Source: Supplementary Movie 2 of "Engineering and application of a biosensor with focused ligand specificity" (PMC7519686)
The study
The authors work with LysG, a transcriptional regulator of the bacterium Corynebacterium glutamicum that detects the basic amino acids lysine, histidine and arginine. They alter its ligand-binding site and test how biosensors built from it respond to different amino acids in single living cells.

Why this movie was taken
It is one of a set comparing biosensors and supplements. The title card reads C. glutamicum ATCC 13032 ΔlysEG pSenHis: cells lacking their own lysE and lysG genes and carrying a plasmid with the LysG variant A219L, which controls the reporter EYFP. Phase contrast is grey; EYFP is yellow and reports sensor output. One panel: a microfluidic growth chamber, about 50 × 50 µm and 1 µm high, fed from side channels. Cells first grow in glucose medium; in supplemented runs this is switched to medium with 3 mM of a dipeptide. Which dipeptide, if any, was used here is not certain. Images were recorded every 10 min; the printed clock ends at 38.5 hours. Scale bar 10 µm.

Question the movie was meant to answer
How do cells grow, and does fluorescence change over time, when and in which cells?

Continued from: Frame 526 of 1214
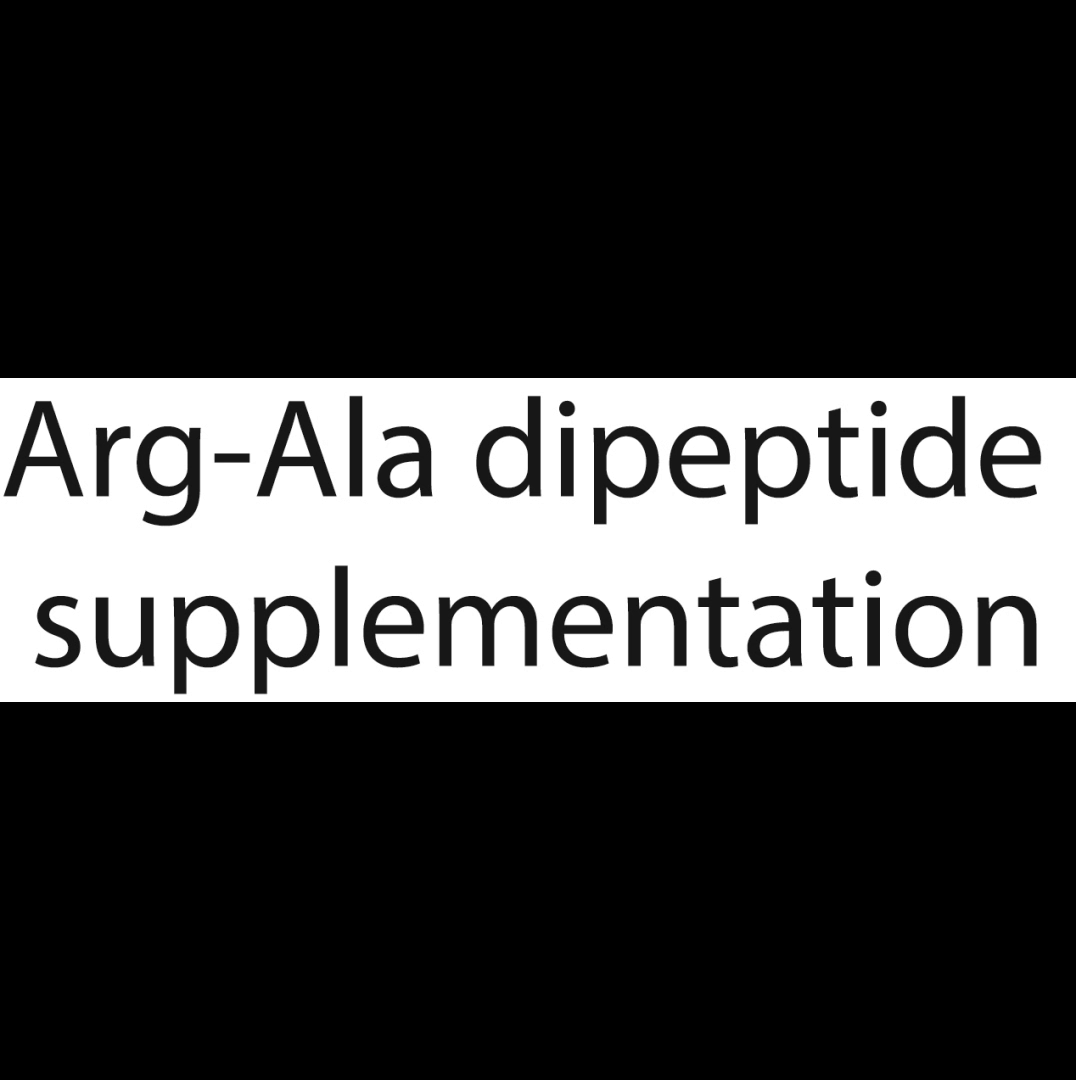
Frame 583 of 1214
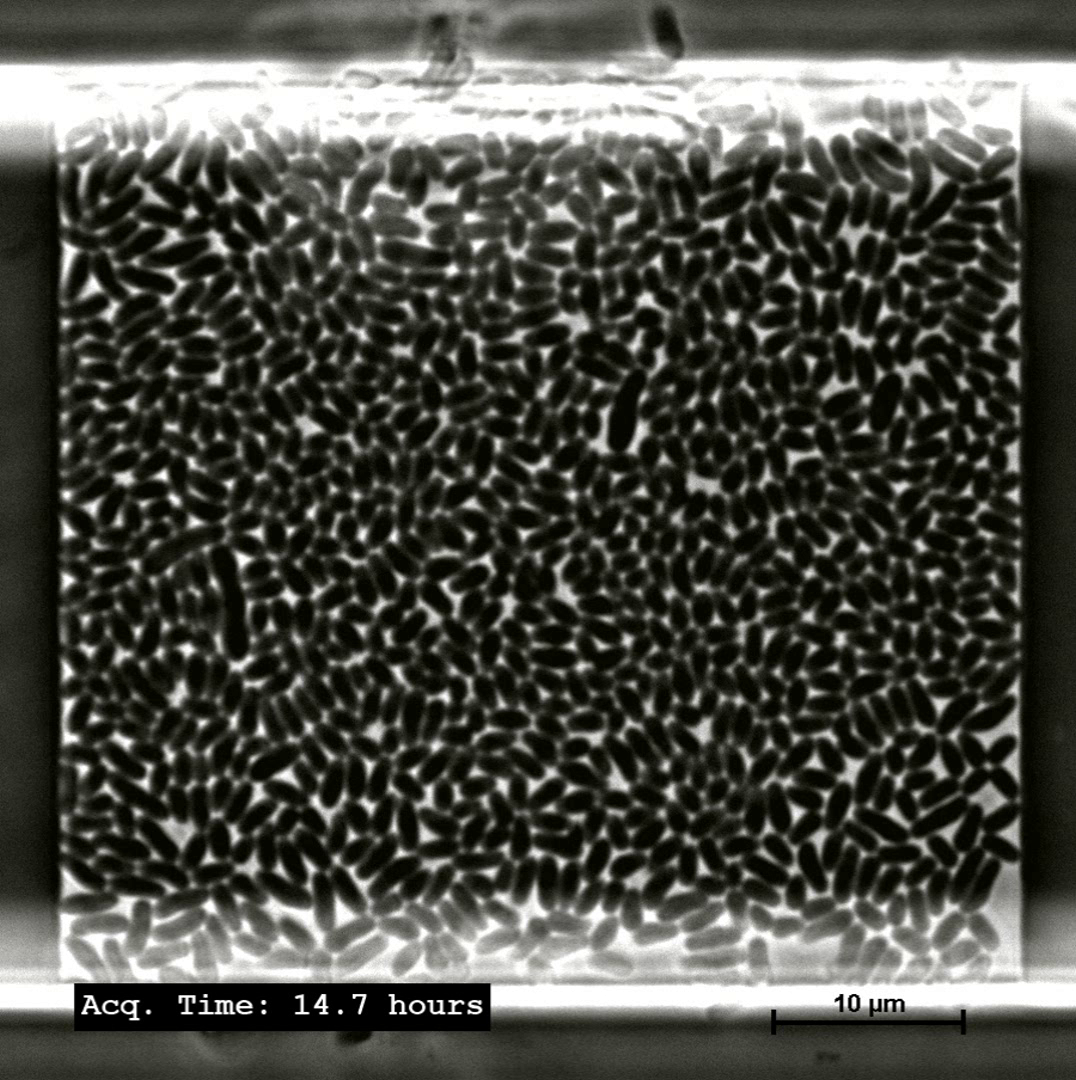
The sensor cells are at the moment of the medium switch, with no visible response to Arg-Ala yet. The clock still reads 14.7 hours, as it did before the card, so no biological time has passed and this is the starting baseline. No cell shows visible EYFP, neither the longer rods near the channels nor the small, nearly oval cells inside nor the unusual rod about 5.7 µm long. Any later glow would therefore be a new response.

The challenge meets a population whose cells probably differ in metabolic state. I suggested that cells beside the channels would meet the dipeptide first, but a small molecule should diffuse 25 µm within seconds to a minute, well inside one 10-minute interval. A lasting edge-first response would instead point to outer cells consuming the dipeptide, or to slow synthesis inside. EYFP also needs oxygen to mature, so darkness in the interior alone would be weaker evidence that LysG A219L ignores arginine.

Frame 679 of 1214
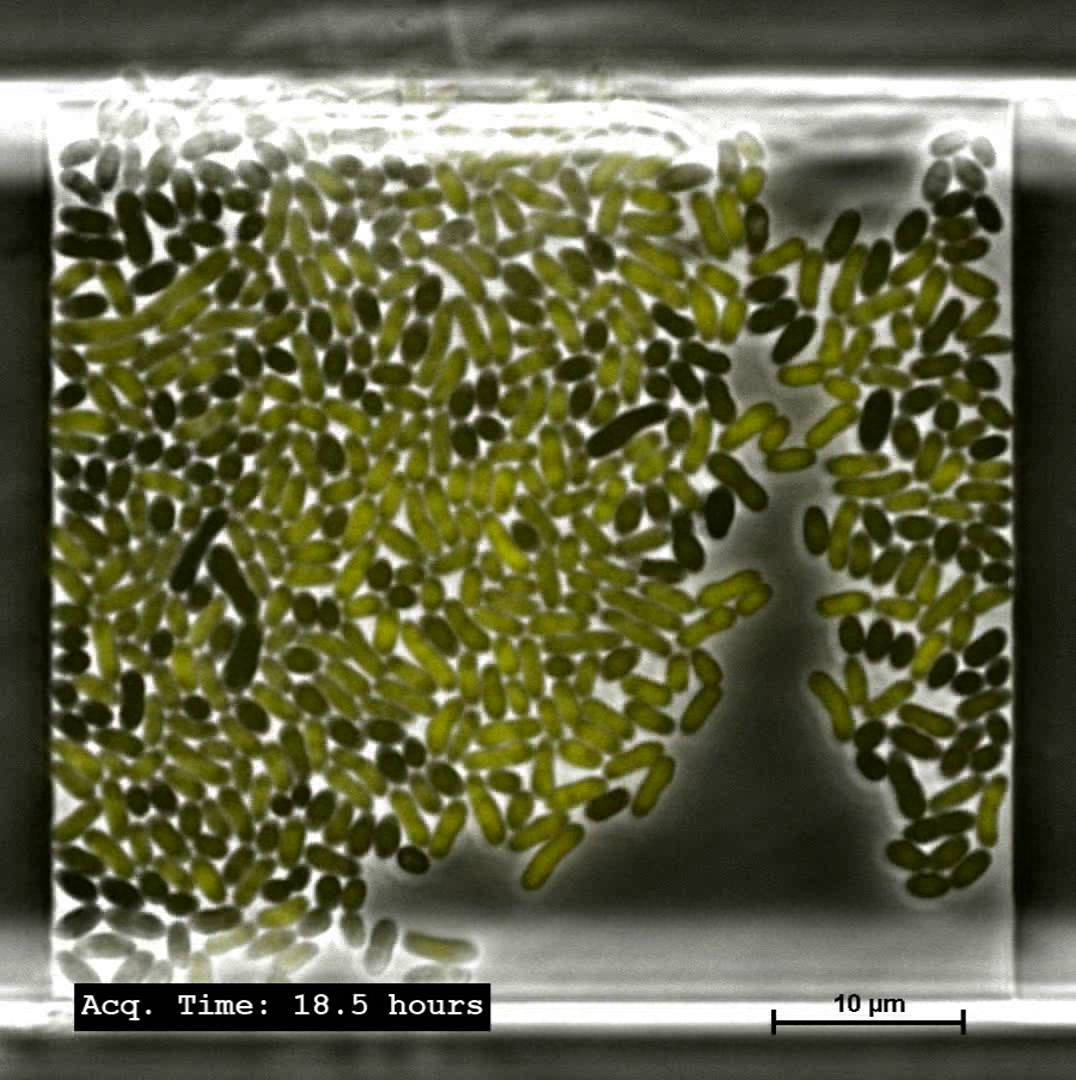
LysG A219L is switched on after the change to Arg-Ala, weakly in most cells at first and then unequally. EYFP is undetectable at 15.5 hours, faint from 15.8 and still climbing at 18.5, a delay that fits dipeptide uptake, cleavage, transcription and EYFP maturation. The same strain stays dark in the companion Ala-Ala run, so neither a medium switch nor alanine is enough to light it. A219L therefore probably keeps some arginine sensitivity, although an arginine-induced rise in histidine remains possible.

Interior cells respond too, so no edge-first wave appears. The cells instead diverge: elongating rods keep brightening while others stall. Rods in one corner gain weak EYFP by about 16.8 hours, then hold it and split into pairs of ovals with little growth, so at least some dim ovals come from division without growth. The longest abnormal rod stays dim, reaches about 7 µm and pinches in the middle by 18.5 hours, so its division was delayed rather than abolished. Rounded cells are common when a pSenLys strain receives Arg-Ala but rare with Ala-Ala or His-Ala, which points to stress from Arg-Ala more than to loss of this plasmid.

Many cells vanished between 15.1 and 15.5 hours, probably flushed out. The survivors lengthen, perhaps helped by space, fresh medium or Arg-Ala itself.

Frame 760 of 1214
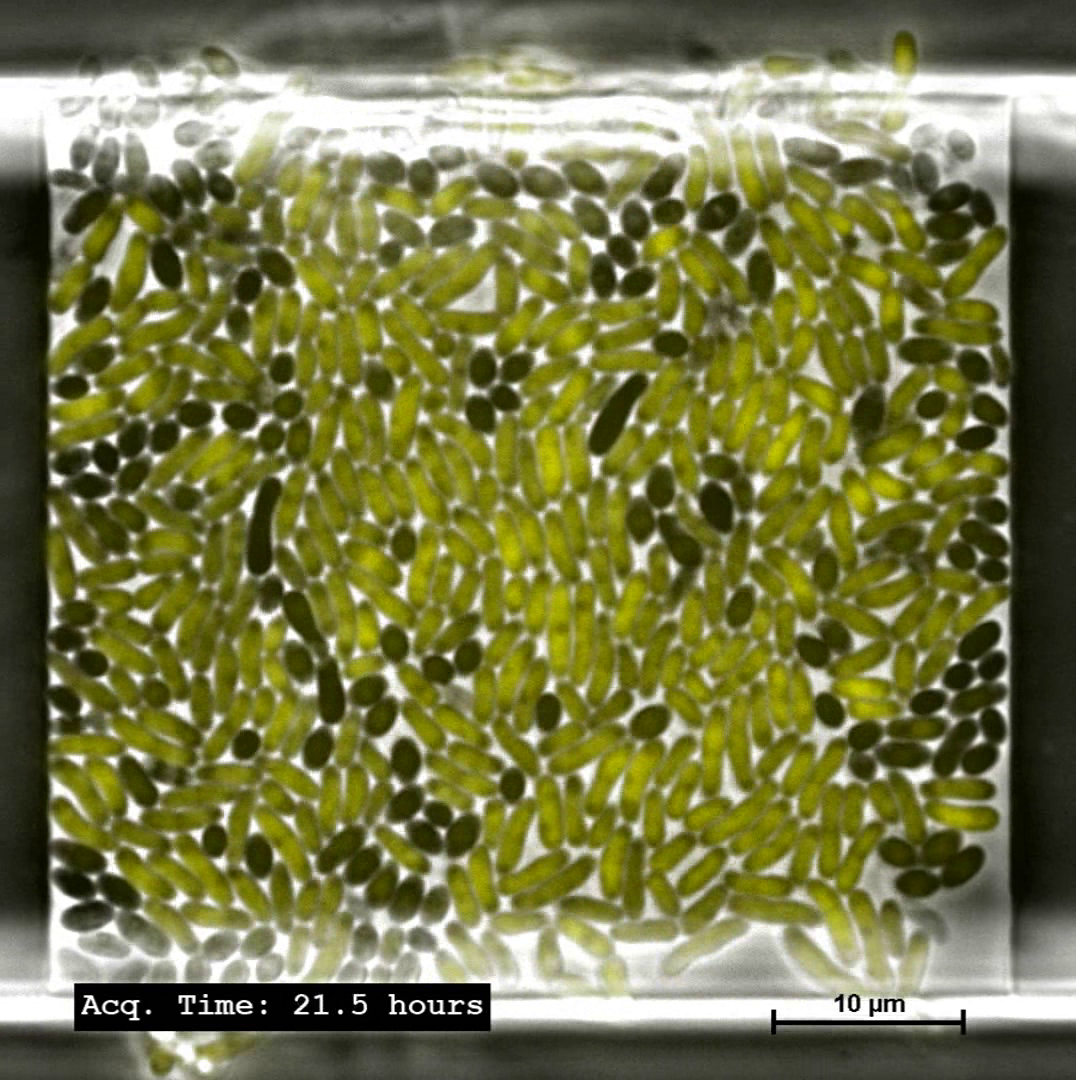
The responding cells are growing and still raising LysG A219L output, while the dark cells have largely stopped. Bright rods lengthen, divide and close the gap by about 20.5 hours. Their EYFP rises by roughly 40% between 18.5 and 21.5 hours even as growth dilutes it, so synthesis still exceeds dilution, which points to sustained ligand inside rather than one brief pulse.

The dark ovals stay small and dim as growing neighbours push them about; one corner cluster of about five barely changes in three hours, and a dim rod beside it seems to fade to a pale remnant by about 19.8 hours, probably by lysis. The longest dark rod has become two dark segments that hardly lengthen, and the other long rods do not grow either. Bright descendants therefore make up more of the population. Arrest with damage from Arg-Ala fits better than simple plasmid loss, because similar dark ovals form in the companion pSenLys strain given Arg-Ala.

Interior rods remain long after the chamber refills, about 2.1 µm against 1.6 µm at 14.7 hours. In the companion Ala-Ala run they stay near 1.6 µm at the same age, so Arg-Ala itself is likelier than free space or fresh medium to explain the lengthening.

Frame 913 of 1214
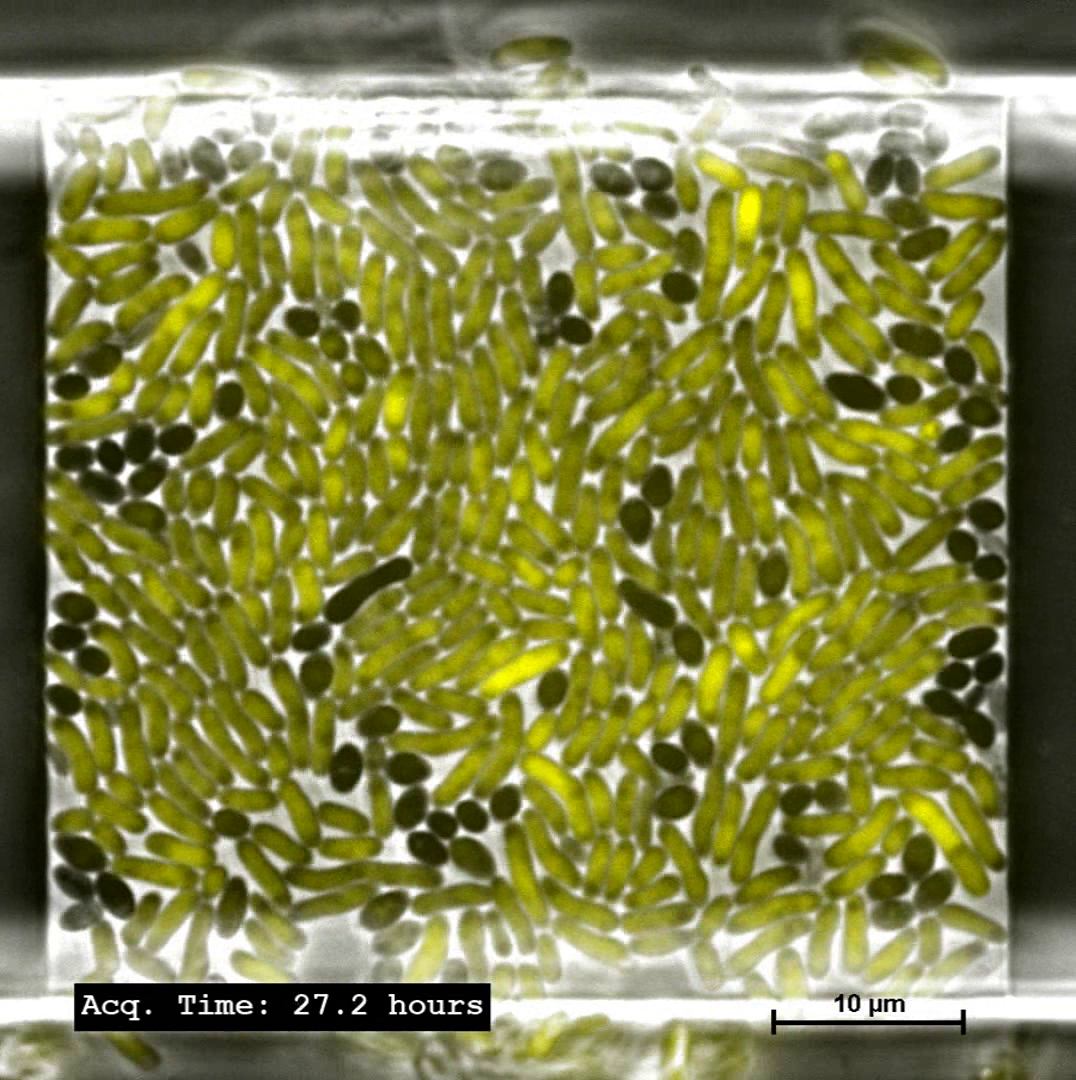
The sensor population approaches a balance, with LysG A219L output nearly offsetting dilution by growth. Typical EYFP climbs by about another 15% and flattens from roughly 25 hours, although cells keep expelling neighbours into the channels and refill gaps that open at 25.8 and 26.5 hours. Arg-Ala is therefore probably still maintaining the ligand pool.

From about 23 to 24 hours, a few rods rise well above the rest. One apparent lineage brightens, elongates and by 25.8 hours has divided into a bright V-shaped pair, so arrested growth alone cannot explain its EYFP. Inherited differences in plasmid copy number, or in ligand level, are likelier; slower dilution could contribute.

Dark cells become a smaller share by more than one route. Some are pushed toward the outlets, including the two halves of the longest rod, which separate by about 25 hours. Another long dark rod disappears between 24.8 and 25.2 hours from among packed neighbours, and several ovals fade to pale remnants in place, so some of the arrested cells probably lyse. Those against the side walls hardly move or grow. Arrest, death and washout of dark cells, with growth of responders, enrich the population for responders more than late switching-on does.

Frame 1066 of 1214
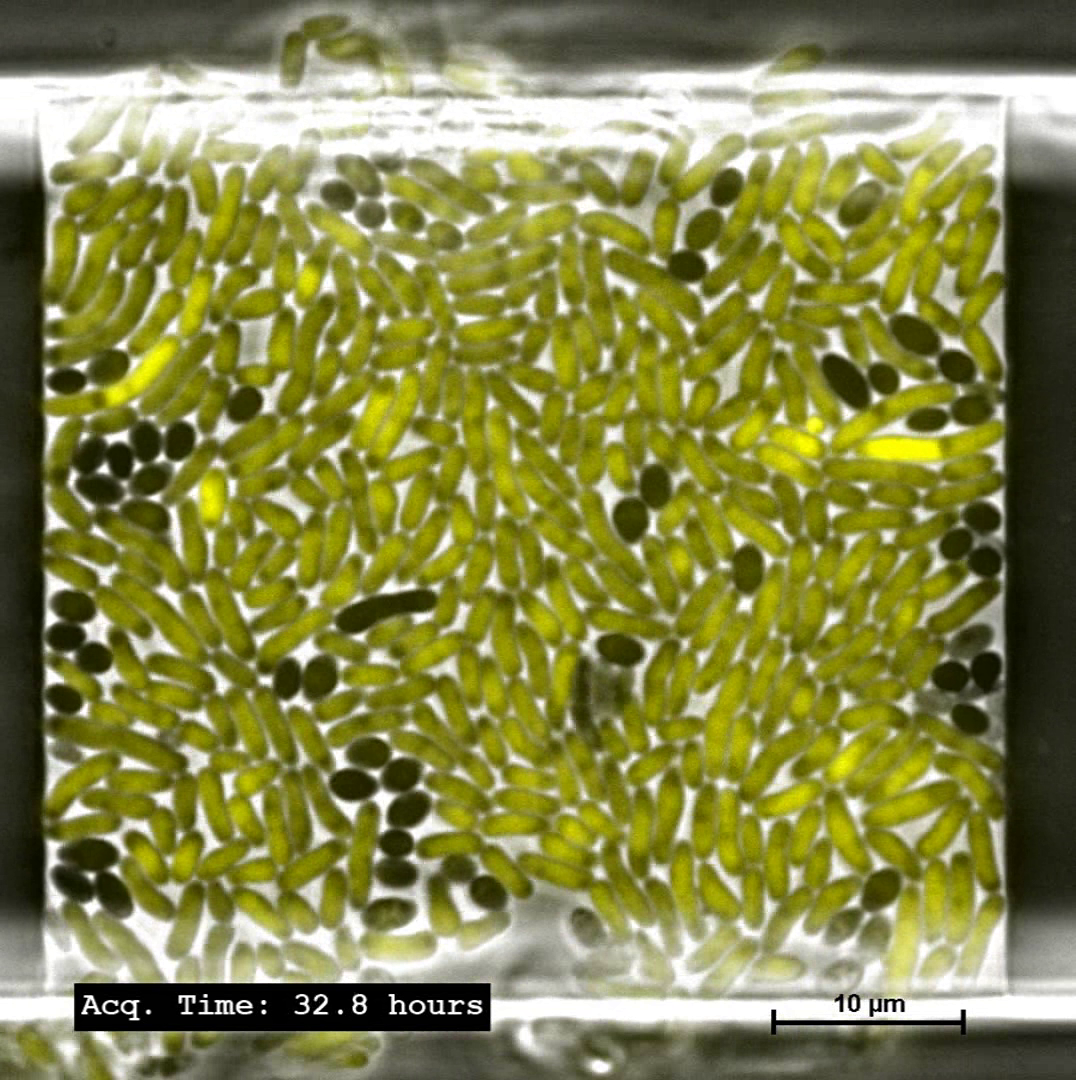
The responding cells hold LysG A219L output near its plateau for another 5.6 hours while continuing to grow and push neighbours into the channels. Typical EYFP is little changed at 32.8 hours, so ligand supply and EYFP synthesis probably still balance dilution. A gap that opens by 28.2 hours nearly closes by 29.8, then reopens at 30.5 before cells fill it.

Some responders fail suddenly. Between 29.8 and 30.2 hours a growing rod about 6 µm long, with ordinary EYFP, turns thin and dark where it lies; another thin dark cell appears at 27.5 hours. Losing EYFP within one 20-minute step is too fast for dilution, so the envelope has probably broken and released it.

Exceptionally bright cells recur near one side wall. There a very bright cell stays joined end to end to a sister of ordinary brightness, with a sharp step between them, which favours unequal inheritance such as plasmid copy number. Another bright group elongates near an outlet and is largely expelled by 32.8 hours.

The dark cells still do not recover: the remaining long rod keeps nearly the same length, and wall clusters persist. The other interior long rod loses its dense outline between 27.2 and 27.5 hours, and one wall oval later fades; both probably lysed, although movement out of focus is possible.

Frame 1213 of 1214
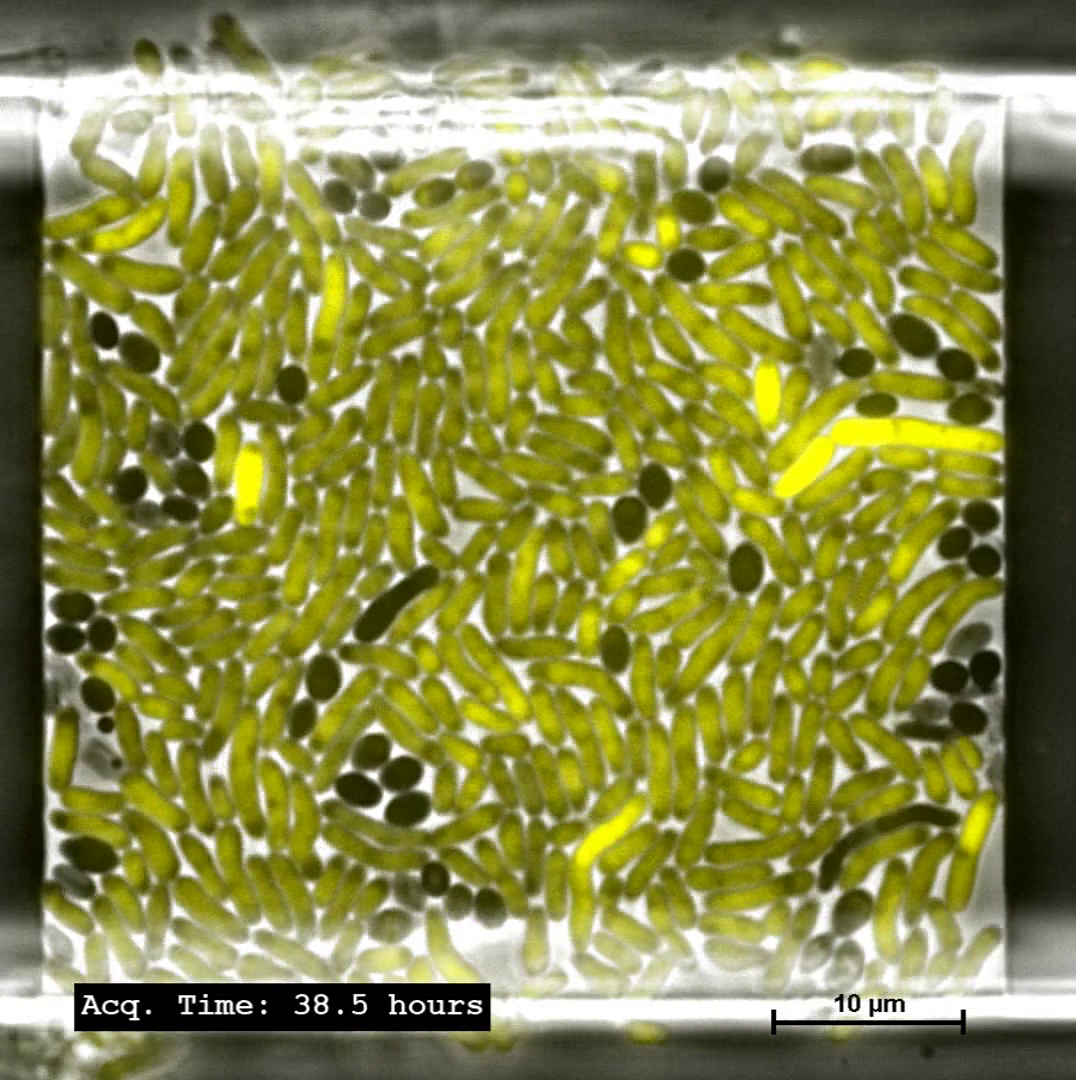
The population ends the run with LysG A219L output still sustained: typical EYFP stays near its plateau, rising only slightly to 38.5 hours while cells keep growing and leaving, so ligand supply and EYFP synthesis probably still offset dilution.

The brightest cells diverge further. One beside the left-wall dark cluster is very bright throughout while lengthening only from about 2.3 to 4.0 µm, so slow dilution probably contributes there. Others form long structures near the side walls, but these contain cross-bands with a step in brightness, so they are probably chains of septated sisters that separate late. Unequal plasmid inheritance could explain the step.

Long bright cells also die abruptly. A chain about 10 µm long near the left wall is bright at 37.2 hours and dark and thin at 37.5; another, about 8 µm long, is bright at 38.2 hours and dark in the same place at 38.5, while the rest of the field is unchanged. Loss of EYFP within one 20-minute step probably means that the envelope failed and the protein leaked out. Extreme length, very high EYFP or arginine stress may be the cause.

Arrested cells show no recovery. The long dark rod turns but barely lengthens, while several wall-cluster cells fade to pale remnants, strengthening the case for lysis.

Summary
LysG A219L couples the level of basic amino acids inside each cell to EYFP. Without LysE, imported arginine should be hard to expel. In glucose medium, about 10 dark rods grew to roughly 190 by 5.7 hours, doubling about every 1.3 hours, then filled most of the chamber by 9.3 hours. Inner cells became short, probably from nutrient limitation, but EYFP stayed undetectable to 14.7 hours, so ligand pools were probably small.

After the switch to Arg-Ala, faint EYFP appeared in most cells from 15.8 hours, probably after uptake, cleavage, transcription and maturation. Cells then diverged. Rods that elongated kept brightening, until EYFP flattened at about 25 hours and stayed near that level to 38.5 hours despite dilution by growth. Others stalled as dim ovals, some formed when rods divided with little growth. Growing responders pushed many dark cells out, and some dark cells faded in place. A few cells became far brighter, some as septated chains, and several long responders lost their EYFP within 20 minutes, probably by lysis.

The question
The movie answers the question clearly for this run. Growth is exponential in two colonies (frames 124–277), then limited by space and probably nutrients (frames 430–520). No EYFP is visible before the switch (frame 583). It appears about one hour after it, rises for about ten hours in growing rods (frames 679–913), stays near a plateau (frames 913–1213) and is weak in arrested cells.

What the sensor detects is clearer with the companion runs. The same strain stays dark with Ala-Ala, glows only faintly with Lys-Ala and ends brighter with His-Ala, if display settings match. From other work, LysG A219L is lysine-insensitive and responds to histidine (PMC10478468). Residual arginine sensitivity is therefore likely, although arginine-induced histidine is not excluded.

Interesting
1. Dark, non-growing ovals persist to 38.5 hours beside responders. Rounded cells make up about a fifth of the sampled central cells by 21.5 hours, against 2% before the switch; they are as common in a pSenLys strain given Arg-Ala and rare with Ala-Ala or His-Ala. Stress from Arg-Ala is likely, and its cause unknown. Propidium iodide, a membrane-potential dye and a constitutive second reporter would separate death, low activity and plasmid loss.

2. A few cells far exceed the plateau, sometimes joined to a sister of ordinary brightness with a sharp step between them. Unequal plasmid inheritance, late separation or excess ligand could explain this. Several long responders then lose EYFP between consecutive images. The loss is clear; leakage through a broken envelope is my reading. Lineage tracking, a chromosomal sensor and a constitutive reporter on the same plasmid would test the first, propidium iodide the second.

3. Interior rods stay long after the chamber refills with Arg-Ala, about 2.1 µm, but remain near 1.6 µm in the Ala-Ala run at the same age. Excess arginine may delay division, or relieve a nutrient limitation. I am fairly sure of the difference, less so of the cause. A range of Arg-Ala doses, with measured elongation and division rates, would distinguish these.

